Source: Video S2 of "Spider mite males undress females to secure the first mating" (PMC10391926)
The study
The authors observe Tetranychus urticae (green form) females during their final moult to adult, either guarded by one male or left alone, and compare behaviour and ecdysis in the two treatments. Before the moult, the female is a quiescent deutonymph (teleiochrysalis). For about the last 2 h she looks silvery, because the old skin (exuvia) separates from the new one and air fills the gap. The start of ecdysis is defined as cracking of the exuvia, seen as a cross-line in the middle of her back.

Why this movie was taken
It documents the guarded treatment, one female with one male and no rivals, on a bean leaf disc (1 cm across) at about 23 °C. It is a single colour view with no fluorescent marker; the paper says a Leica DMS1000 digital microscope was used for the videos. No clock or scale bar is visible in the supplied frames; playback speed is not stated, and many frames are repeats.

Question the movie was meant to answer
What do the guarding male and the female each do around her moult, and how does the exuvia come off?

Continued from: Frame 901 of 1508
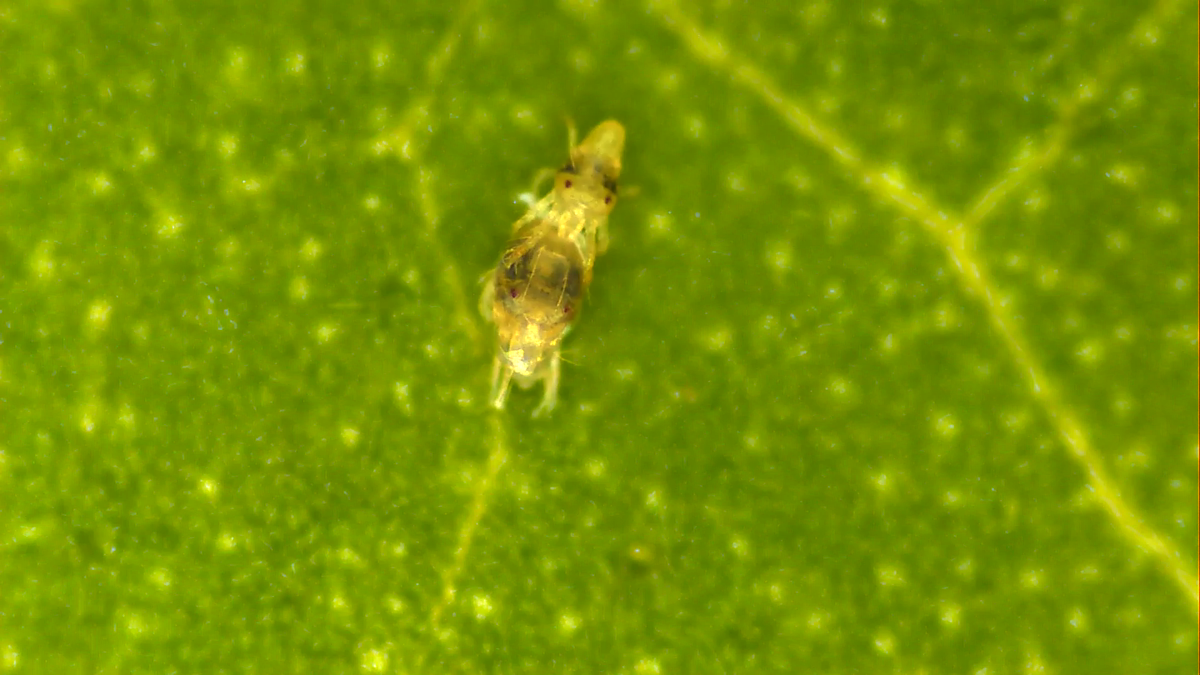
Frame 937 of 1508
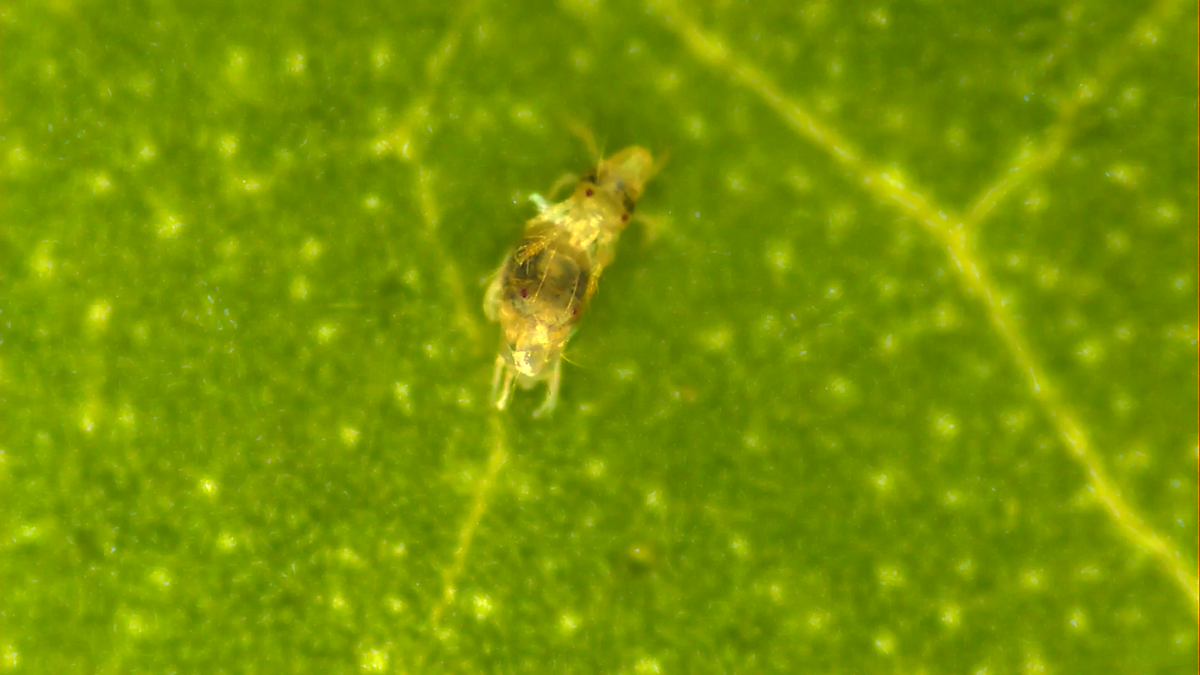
The guarding male keeps twisting around the female's tail end, and her body now seems to turn with him, strengthening the idea that the two are mechanically linked there. He swings outward in steps, with one quick turn near mid-interval, while his head stays at her hind end. Legs reappear on both sides of his body, a stance that could brace him for levering.

The female's eyes drift slightly toward the side he swings to, mostly late, although her pale forelegs stay planted. Her new body is therefore probably rotating inside, or together with, a skin still anchored in front. The crumpled, pale skin at her tail shifts the same way, and the whitish tag stands out as a clearer, forked flap. Loosened rear cuticle fits best, though neither his grip nor a detached piece is visible, and her own contractions could contribute.

The sharper lines on her mid-back run mostly lengthwise, so they are more likely setae or folds than the cross-line crack.

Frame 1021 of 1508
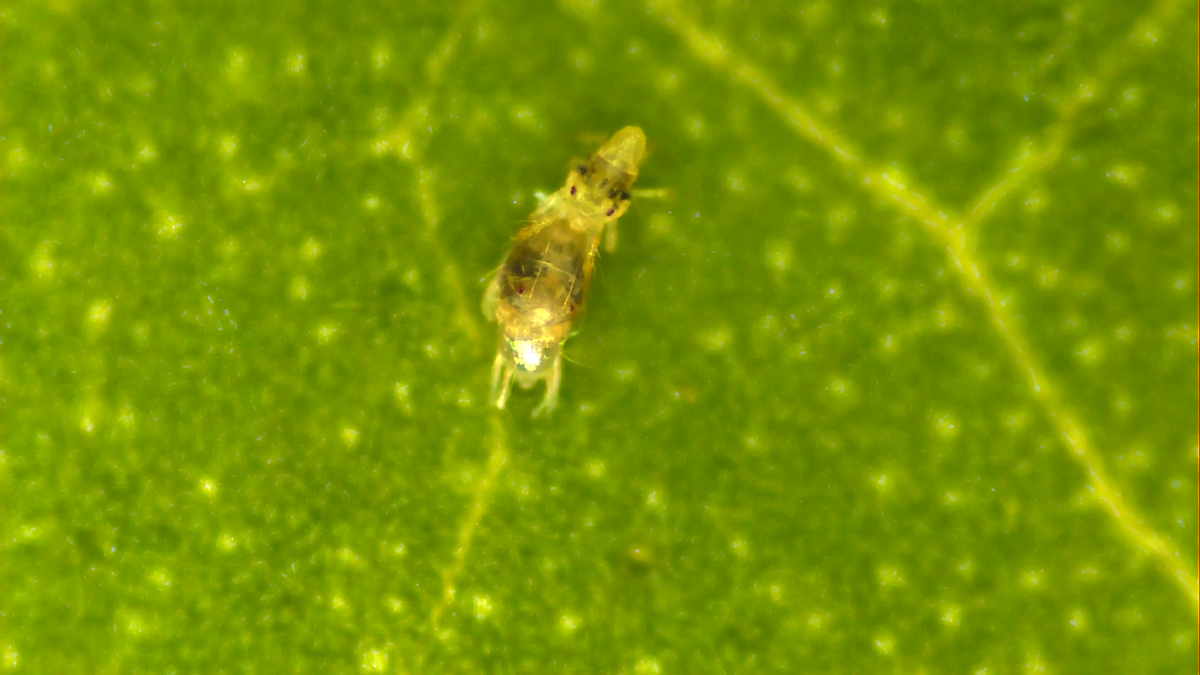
The guarding male swings back toward the female's midline and extends his hind body with one leg braced out to the side, as if hauling on skin already gathered at her tail. At first he mostly resets his legs, and the swing comes later. The pale material between his head and her back looks smoother and less crumpled, and the tuft of setae on her flank is displaced. That fits pulling, but no grip is visible, and the turn itself could explain some of it.

The female's front air pocket partly refills before his main movement, brightening again though to far less than its first extent, while her pale forelegs stay planted and her eyes edge slightly tailward. This reopening fits her body shifting within the front skin, with internal pumping a plausible driver.

A thin pale line returns across her mid-back late in the interval and persists to the end. It lies at the same distance behind her eyes as the line that faded earlier and crosses smooth, bare-looking cuticle, so it is probably the furrow between front and hind body flexing again, not a new crack.

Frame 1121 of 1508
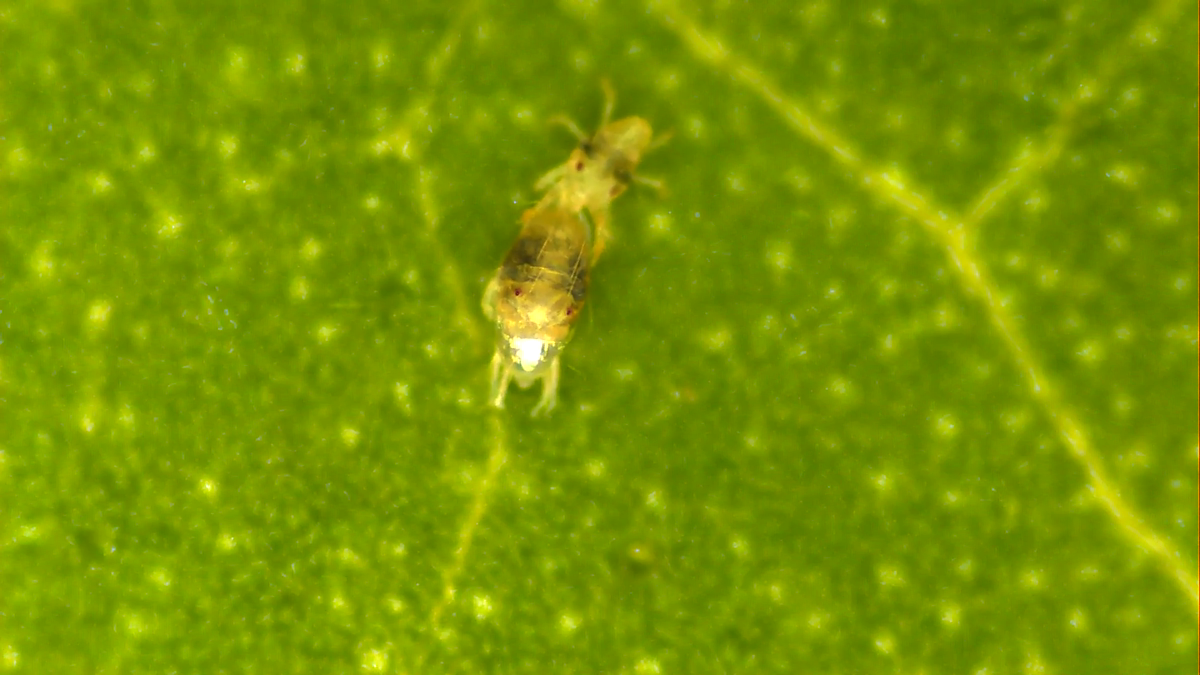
The male now braces and backs away from the female's tail end, which fits a sustained rearward pull. He spreads his rear legs onto the leaf early on. Later his head and pale forebody draw back from her, although the tip of his hind body barely shifts, so he has probably tilted or arched up. One front leg still runs along her flank, with a gap opening between leg and body. Her rear outline is clean and rounded with no silvery sheet left on it, which supports a hind back already cleared of old skin. No sleeve of skin visibly follows him, so he may simply be shifting his hold.

The pale line across her mid-back keeps its place behind her eyes and no gap opens at it, as expected of a body furrow. Her front air pocket becomes brighter and more continuous, mostly late, while her eyes move only slightly headward and her forelegs stay planted, so her front end is still capped.

The whitish tag merges with the pale mass beside his forebody and then passes out of view as his legs spread. It may be loosened skin hidden beneath him, or partly a leg.

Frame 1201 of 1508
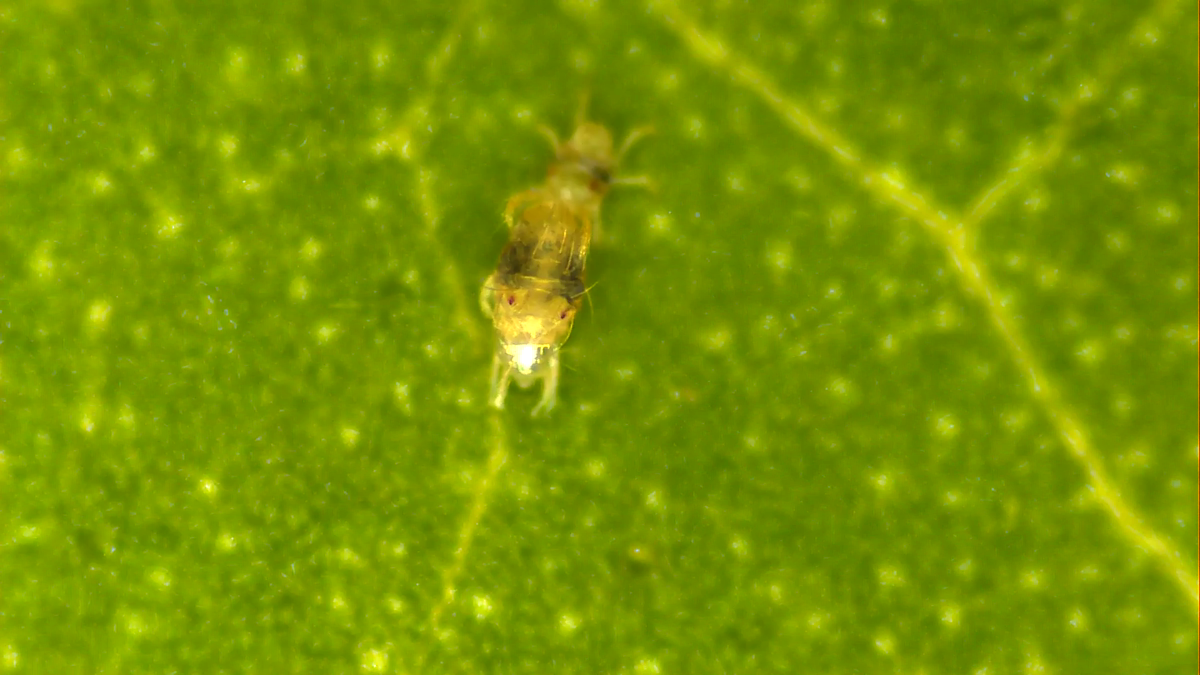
The female buckles between her front and hind body as the male settles around her tail, probably because her body is being pushed toward the planted front cap. The single pale line across her mid-back gradually becomes a narrow dark band with pale margins, and a step forms in her outline there. It starts from the furrow that has come and gone on bare cuticle, so it is better read as a deepening fold than as the old skin opening. Her eyes meanwhile move headward, reversing their earlier slow retreat, while her pale forelegs stay planted, and her front air pocket shrinks. Fine setae spread outward beside the fold, first on one side and later on both, probably adult setae springing free.

The male swings stepwise onto her midline, and his front legs come to clasp both sides of her hind end. His body darkens, foreshortens and loses focus while her back stays sharp, so he has probably dropped below it and begun to work under her tail. A straight pull from that brace remains possible, but her headward shift fits pushing better. Her front end remains capped and no piece of skin comes away.

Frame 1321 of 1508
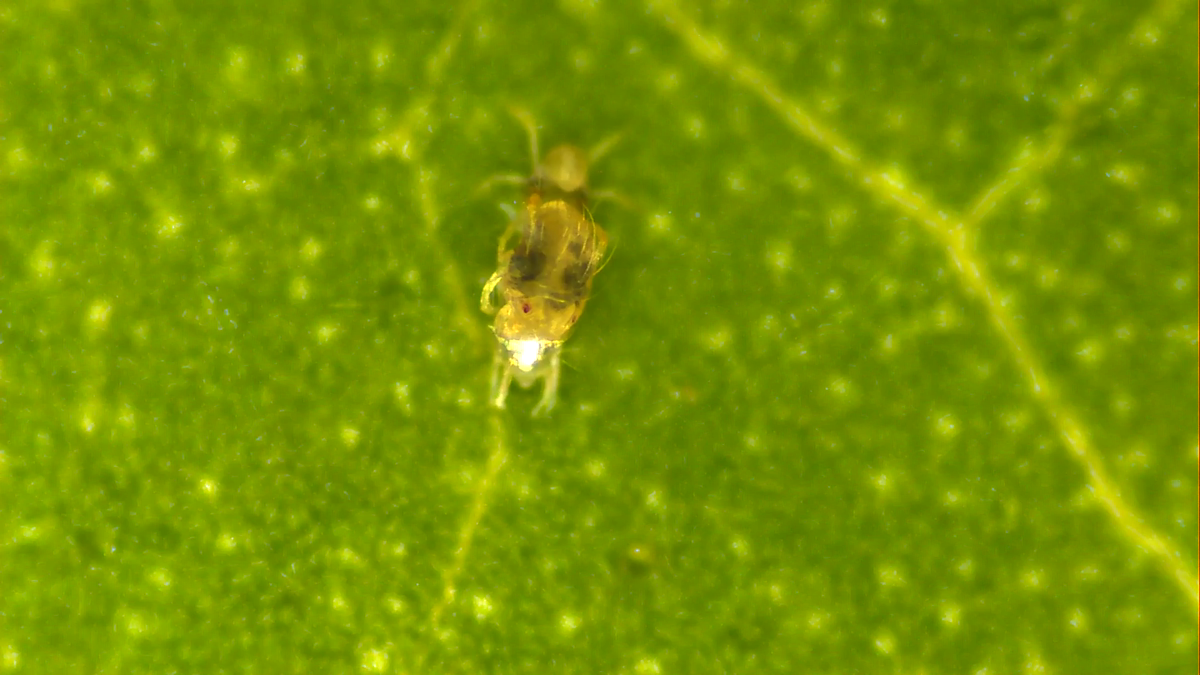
The male pushes beneath the female's tail while her freed legs begin to unfold, so the pair appears to be moving from shedding toward mating. He swings stepwise onto her midline, his pale forebody disappears under her hind end, and his rounded hind body and spread legs stay visible behind her. Spider mite males mate with the hind body bent (PMC11255374), so this could be an early mating position, though he could also be stripping more skin; neither a grip nor copulation is visible. A whitish scrap shows at her tail, probably the crumpled rear exuvia.

Her hind body holds its stretched shape at first, then looks shorter and rounder late in the interval, perhaps because its tip is lifted as he goes under. Rows of long setae stand along smooth cuticle, and no old-skin edge crosses it, so her hind half already looks bare. Bent, pale legs show more clearly on one flank, probably her own, although some segments could be his.

Her body also rolls: late on, one eye moves toward her midline and the other toward the edge, and both shift further headward, while her pale foreleg sheaths and bright front air pocket stay put. His leverage and her own effort could both contribute.

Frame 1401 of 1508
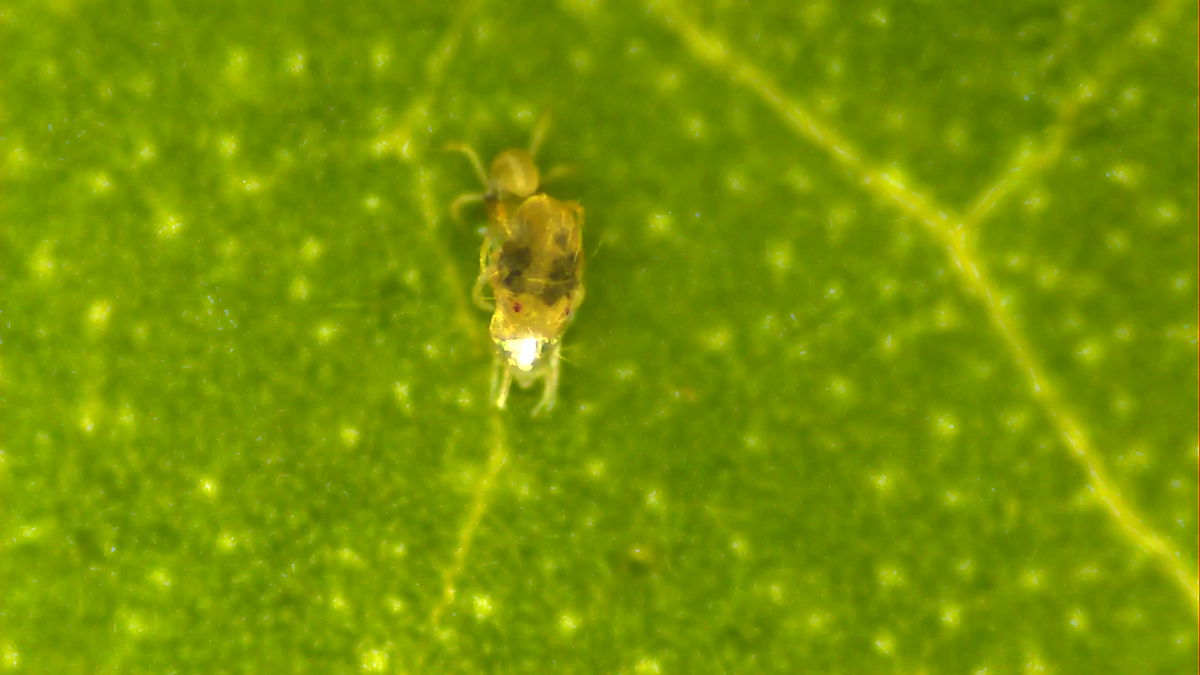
The female now moves a freed hind leg, which fits a hind half that has left the old skin. The bent leg on her flank, just behind her eyes, reaches outward early in the interval, then folds back against her body while the male stays at her tail. This independent stroke suggests the leg is hers rather than his. A similar leg outline shows on her other flank by the end. She may be flexing to work the remaining skin loose, since her forelegs are still capped: the pale foreleg sheaths and bright air pocket stay put.

She rolls a little further at first, turning one eye toward the edge, and then partly back toward level late in the interval. The male sways with her rear, then swings to one side at the end, his forebody beside or under her tail near a persistent whitish scrap, probably the rear exuvia. Joint movement fits mechanical coupling, but I see no clear grip and no copulation.

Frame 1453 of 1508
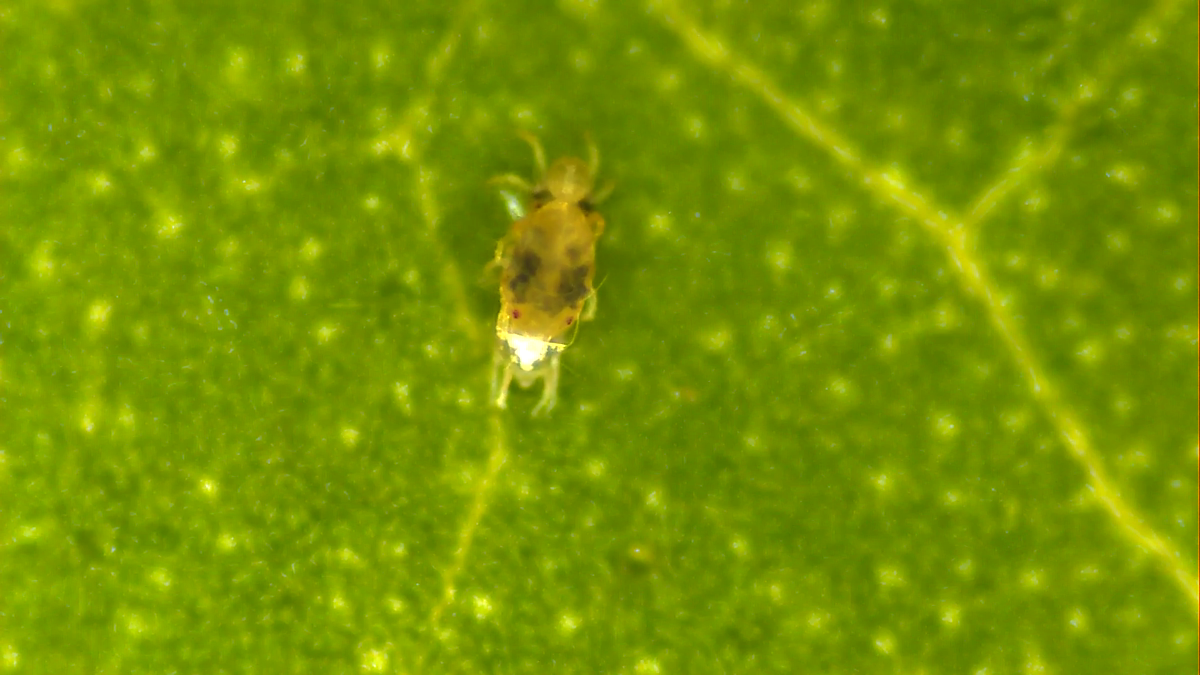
The female works her freed legs on both sides, as expected with her hind half out and only her front end still capped. The bent leg on one flank folds in, and the leg on the other pushes outward by mid-interval and stays there. She also rolls level, with both eyes in view and her hind body fuller and smoother by the end. Leg bracing and body-fluid pressure are probably helping, but her pale foreleg sheaths stay planted and her eyes edge further headward, so she is not yet backing out. The bright air pocket ends in a sharper edge ahead of her eyes, probably the torn margin of the front cap.

The male holds at her tail, then swings quickly onto her midline at the end, with his forebody beneath her and his dark gut spots showing on either side of her tail. A silvery scrap shifts the same way and brightens beside him, probably the crumpled rear exuvia still caught at her tail or under him. I cannot see whether he holds it or whether copulation has begun.

The mid-back line fades as she levels and leaves nothing open behind it, so it was a fold of her body.

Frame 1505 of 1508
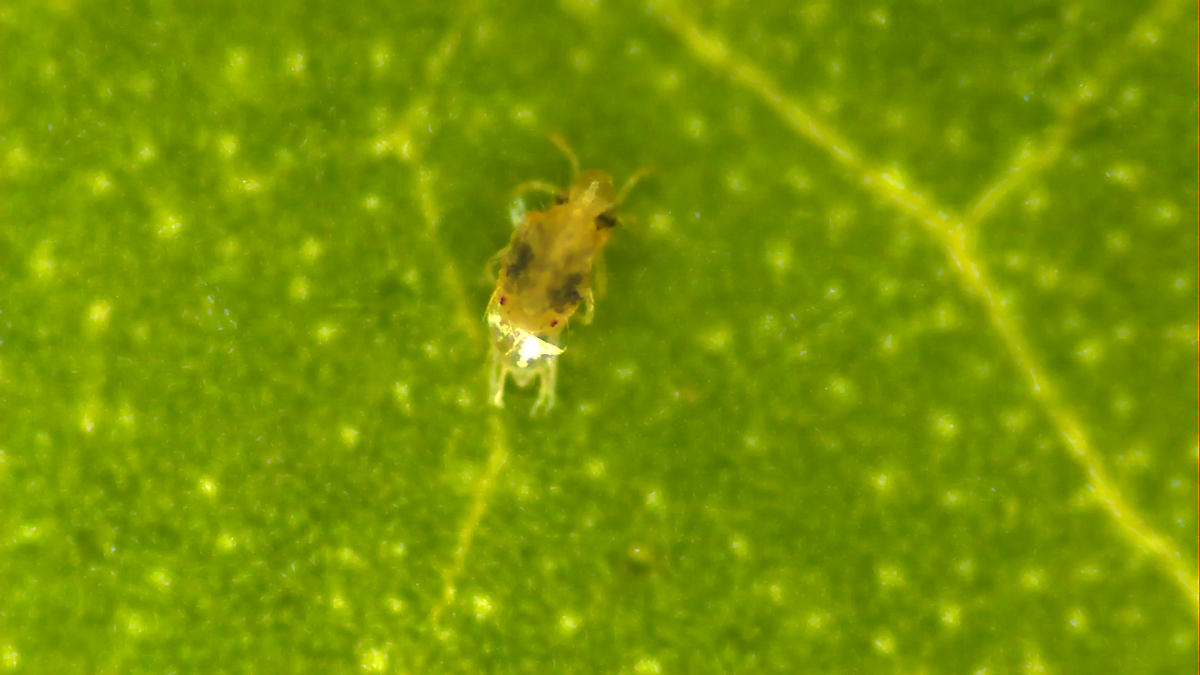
The male bends his hind body up against the female's tail while her front end is still capped, so the pair has very probably reached a mating posture before she is fully out of her skin. As he swings with her rear, his forebody stays beneath it, his dark gut spots show beside her tail, and from early in the interval the tapered tip of his hind body meets and overlaps her tail end and stays there. Males of this species bend the hind body when they attempt to mate (PMC11255374). Genital contact cannot be resolved, so copulation is likely but not shown.

The female twists against the front of her old skin, which now looks like an anchored cap. Her tail swings to one side as her head shifts the opposite way, mostly early, and she then holds that oblique posture. The pale foreleg sheaths stay planted while the bright air pocket's rear edge tilts and ends in a pointed corner, the torn margin of the cap. One eye moves tailward but the other hardly does, so this is rotation more than backing out. Twisting could loosen the cap, driven by her braced legs, his leverage, or both.

The silvery scrap barely moves now and later dims, so he need not be holding it. With the movie almost over, her forelegs remain sheathed.

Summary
The female sheds a loosened, air-filled skin in two parts: the rear part slips off tailward first, while the front stays on the leaf as a cap over her forelegs. With no clock, I give times as frames. At 1 the skin has probably already split, because smooth back lies between a straight-edged bright front patch and a crumpled silvery sheet on her hind back. From 1 to about 605 the guarding male repositions over her back, her front air patch swells a little (369), then collapses to flecks (489) and stays dull. From about 550 to 773 the rear skin bunches into a silvery sheet on one flank and narrows toward his mouthparts as he backs off her tail. By about 900 the last bright fold has left her back and a whitish tag protrudes beside him. He twists at her tail (853–937), braces rearward (1021–1121), then drops under it (1201–1321). Her freed hind legs move (1321–1453). At 1505 his hind tip is bent against her tail while her forelegs are still capped.

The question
The movie answers this mostly. The male does not simply wait: he stays over the loosening skin, backs away as it slides toward his mouthparts, levers at her tail, and then takes what is very probably a mating posture. The female shifts inside the front skin: her eyes creep tailward by about a fifth of their spacing until about 1060, then move headward again as he goes under her. The thin line across her mid-back at 430–625 and again at 1021–1435 is a body furrow, not the crack: it comes and goes near one place behind her eyes and never opens. Three things are missing: the first crack, which probably precedes the movie, a visible grip on the skin, and release of the front cap. The companion movies help. The other guarded female also loses the rear skin first, at the male's mouthparts, and the front cap stays on. The solitary female works her legs out of the front cap while silvery skin remains on her hind body. With one or two animals each, this suggests, without proving, that the male strips the rear part.

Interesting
1. *The male may change the order of shedding*: rear first when guarded, front first when alone. I am fairly sure of the order in these three movies, less sure it is general. Scoring which half comes off first in many guarded and solitary females would test it, as would removing the male just after the crack.

2. *The front air gap closes and partly reopens* (bright at 1, flecks at 489, partly bright at 1021 and brighter by 1121). This may reflect body-fluid pumping that loosens the cap. I am confident the brightness reverses, less sure why, because tilt changes reflection. Filming solitary females under fixed, multi-angle light would test it.

3. *The male bends his hind tip to her tail before her forelegs are free* (about 1468 onward). Stripping the rear skin first would expose her genital opening early and help secure the first mating. I am fairly sure of the posture, not of sperm transfer. Side-view filming, and checking for sperm in females separated at this stage, would settle it.

